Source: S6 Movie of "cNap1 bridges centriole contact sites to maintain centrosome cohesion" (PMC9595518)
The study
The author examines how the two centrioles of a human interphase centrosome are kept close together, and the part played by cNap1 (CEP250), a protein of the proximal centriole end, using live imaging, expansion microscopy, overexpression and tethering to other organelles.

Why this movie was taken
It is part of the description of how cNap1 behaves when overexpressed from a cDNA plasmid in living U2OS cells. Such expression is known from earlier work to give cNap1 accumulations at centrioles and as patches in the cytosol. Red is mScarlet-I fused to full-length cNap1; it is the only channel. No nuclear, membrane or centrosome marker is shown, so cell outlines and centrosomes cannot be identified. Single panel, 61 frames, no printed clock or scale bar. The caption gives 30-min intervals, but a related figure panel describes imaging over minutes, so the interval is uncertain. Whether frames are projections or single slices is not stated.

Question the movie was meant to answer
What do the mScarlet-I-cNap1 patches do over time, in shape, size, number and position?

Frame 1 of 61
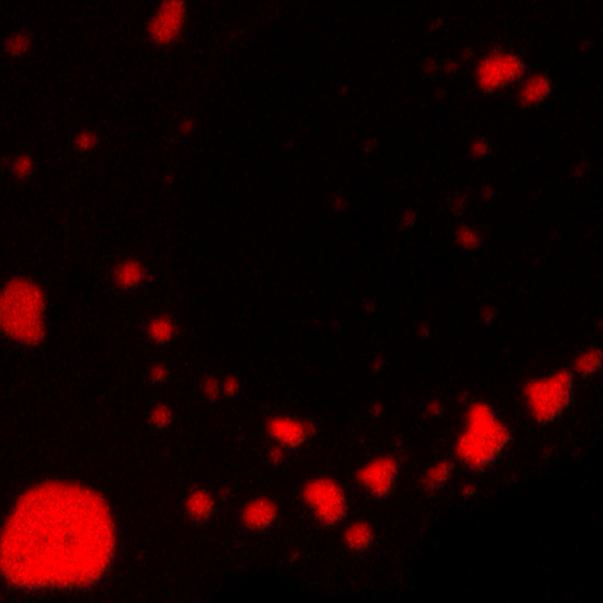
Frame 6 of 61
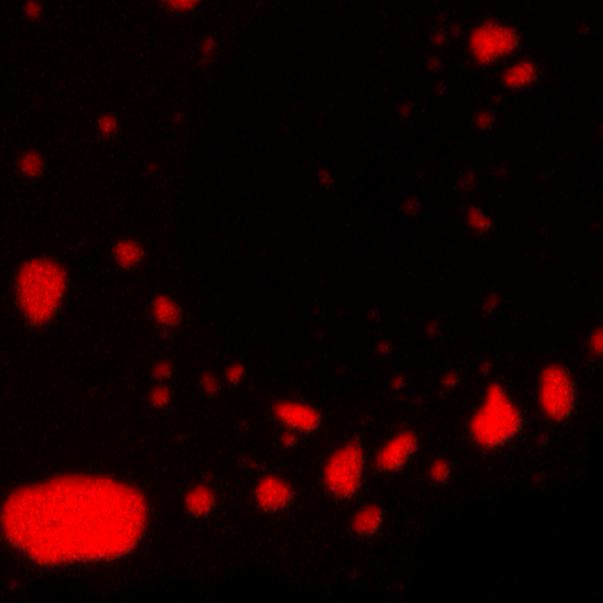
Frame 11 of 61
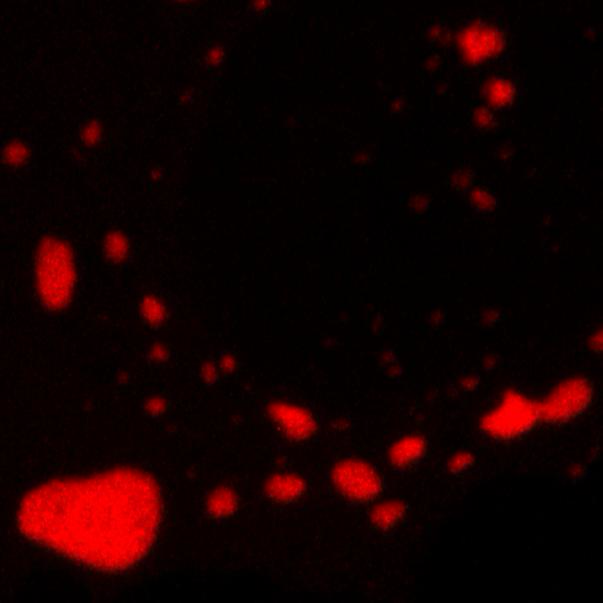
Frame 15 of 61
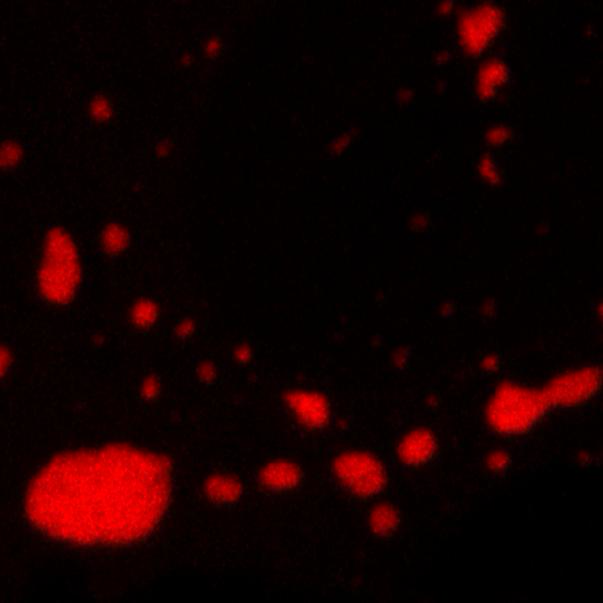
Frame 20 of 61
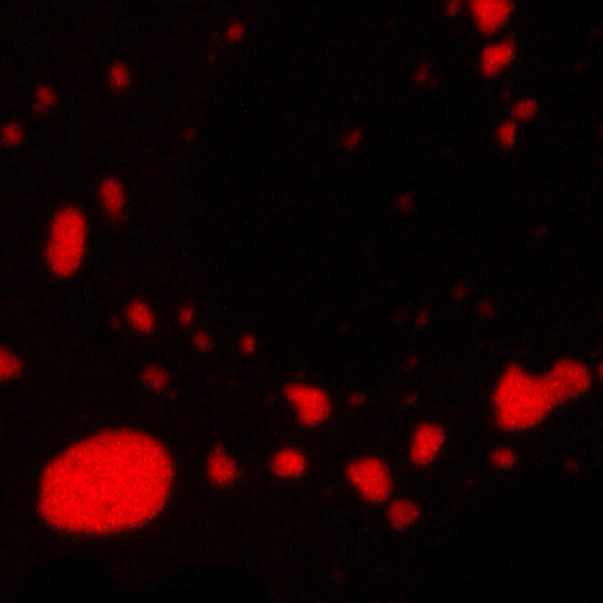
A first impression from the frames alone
The pair that fuses last has been a pair since frame 1: lifelong partners that nearly touch, separate, move together and meet again. Seen: followed back, the two small patches that join at frames 60 to 61 appear to be the same two that lie almost in contact in frames 1 to 4. They separate to about twice that spacing by frames 15 to 28, stay side by side while the arc moves, stretch in parallel at frames 57 to 58, then meet. Their sizes stay similar. Other neighbours drift apart or exchange partners. Inference: a persistent bounded spacing suggests a tether or a shared support, such as a filament, a common organelle or rootletin fibres. More speculatively, each could coat one centriole of a loosely linked pair, so the last contact would be centrosome cohesion and not random coalescence. The notes treat this only as a late contact. Simple co-movement in crowded cytoplasm remains possible.

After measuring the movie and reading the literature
Two small protein blobs part, then meet
In one cell, two small cNap1 blobs that nearly touch at the start of a movie of about ten minutes drift almost three times further apart and join in the last two frames, but nothing in their motion requires a tether between them.

What cannot be tested comes first: this cell has no rootletin, centriole or nuclear marker, and my motion tests cannot detect a weak or slack tether. What follows concerns one pair in one cell.

The first reader identified the patches correctly. Two small cNap1 patches at the lower-left edge of the dark, probably nuclear area can be followed in 61 of 61 frames without a swap. They start 19 px apart, reach 54 px at frame 28, come back to 30 px near frames 48-49 and are bridged in the last two frames. Two supporting details fail: the left patch brightens well beyond its partner around frames 26-32, and in most of frames 19-40 another patch is nearer to it than the partner is.

Panels of a supplementary figure come from this movie and imply about 10 s per frame (inference). 'Lifelong' is therefore about ten minutes, over about 0.9 to 2.6 um.

Is the pair linked? From one frame to the next their displacements are uncorrelated (0.04, interval -0.13 to 0.21), the lowest of 15 close pairs, and the spread of their separation is 10th lowest of 15. The right patch is better coupled to the larger patch on its other side (0.43 at one frame). Shuffling the pair's own steps gives equally bounded histories in about a third of runs. Against this, their relative motion over 20 frames is second lowest of the 15 pairs, though both move even less relative to that larger neighbour. Simulations set the limit: a stiff spring would usually have been flagged, a weak spring or slack rope would not.

The centriole version is weaker. The pair is beyond the paper's 1.6 um split threshold in 44 of 61 frames at the inferred scale, while plotted endogenous pairs stay within about 1.2 um.

The source paper already reports coalescence of such patches. In its S5 movie two patches that began far apart joined. It also shows patches on rootletin fibres, some around the nucleus, with extra rootletin present, so a slack fibre remains possible. It does not, as far as I found, track this pair.

Best reading: two free condensates in shared, jostling surroundings that met by chance, about 75%. The observation stands. The tether and centrosome-cohesion interpretation is not supported, and in its slack form not excluded. Rootletin and centriole markers in the same cell would decide.

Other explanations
1. Weak or slack tether, or pair-specific support such as a rootletin fibre, ~20%. For: cNap1 patches bind rootletin fibre ends and move with them (S8); in S7 fibres run round the nucleus with patches on them; low 20-frame relative motion; tests have no power here. Against: no short-lag co-movement, R follows c10 better, and S7 and S8 carry extra rootletin.
2. Two centrioles of a loosely linked centrosome, ~3%. For: overexpressed cNap1 also coats centrioles. Against: separation is >33.3 px (~1.6 um, the paper's 'split' threshold) in 44 of 61 frames at the inferred scale, while plotted endogenous pairs stay ~0.25-1.2 um (S1G Fig); many similar patches are present; no marker.
3. Identity swap, ~2%: step sizes and visible neighbours speak against it.
4. For the contact only, overlap in projection, ~15%: two frames, projection mode not stated; bridged intensity 0.8. This can hold alongside any of the above.

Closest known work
Nearest: PMC9595518 (source, passages and figures opened): same construct, coalescence of patches and rootletin end-binding. Left as new: only the ten-minute history of one pair that nearly touches, parts and meets. PMC5918241 (opened, passages): endogenous centriole pairs split and rejoin repeatedly in interphase; similar pattern, but marked centrioles. PMC10541124 (opened, passages): synthetic condensates whose coalescence is limited by confined, activity-driven motion in the cytoplasm; same kind of physical explanation, other protein, no pair histories found in the passages read. PMC4441491 and PMC11788481: search openings only.

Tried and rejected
Threshold-only tracking merged the pair in early frames; replaced by watershed. Identity swap: no evidence. Exceptional boundedness: not found (10th lowest spread of 15 pairs; shuffles), but the shuffle test cannot see weak or slack links. Stiff tether: disfavoured. Pair-specific short-lag co-movement: not found; the same measure finds coupling in R-c10 (0.43). Pair-specific stretch at 57-58: weakened. L's gain in intensity at frames 26-32: absorption of faint material or a focus change, unresolved. The 15 comparison pairs share members and may contain link errors.

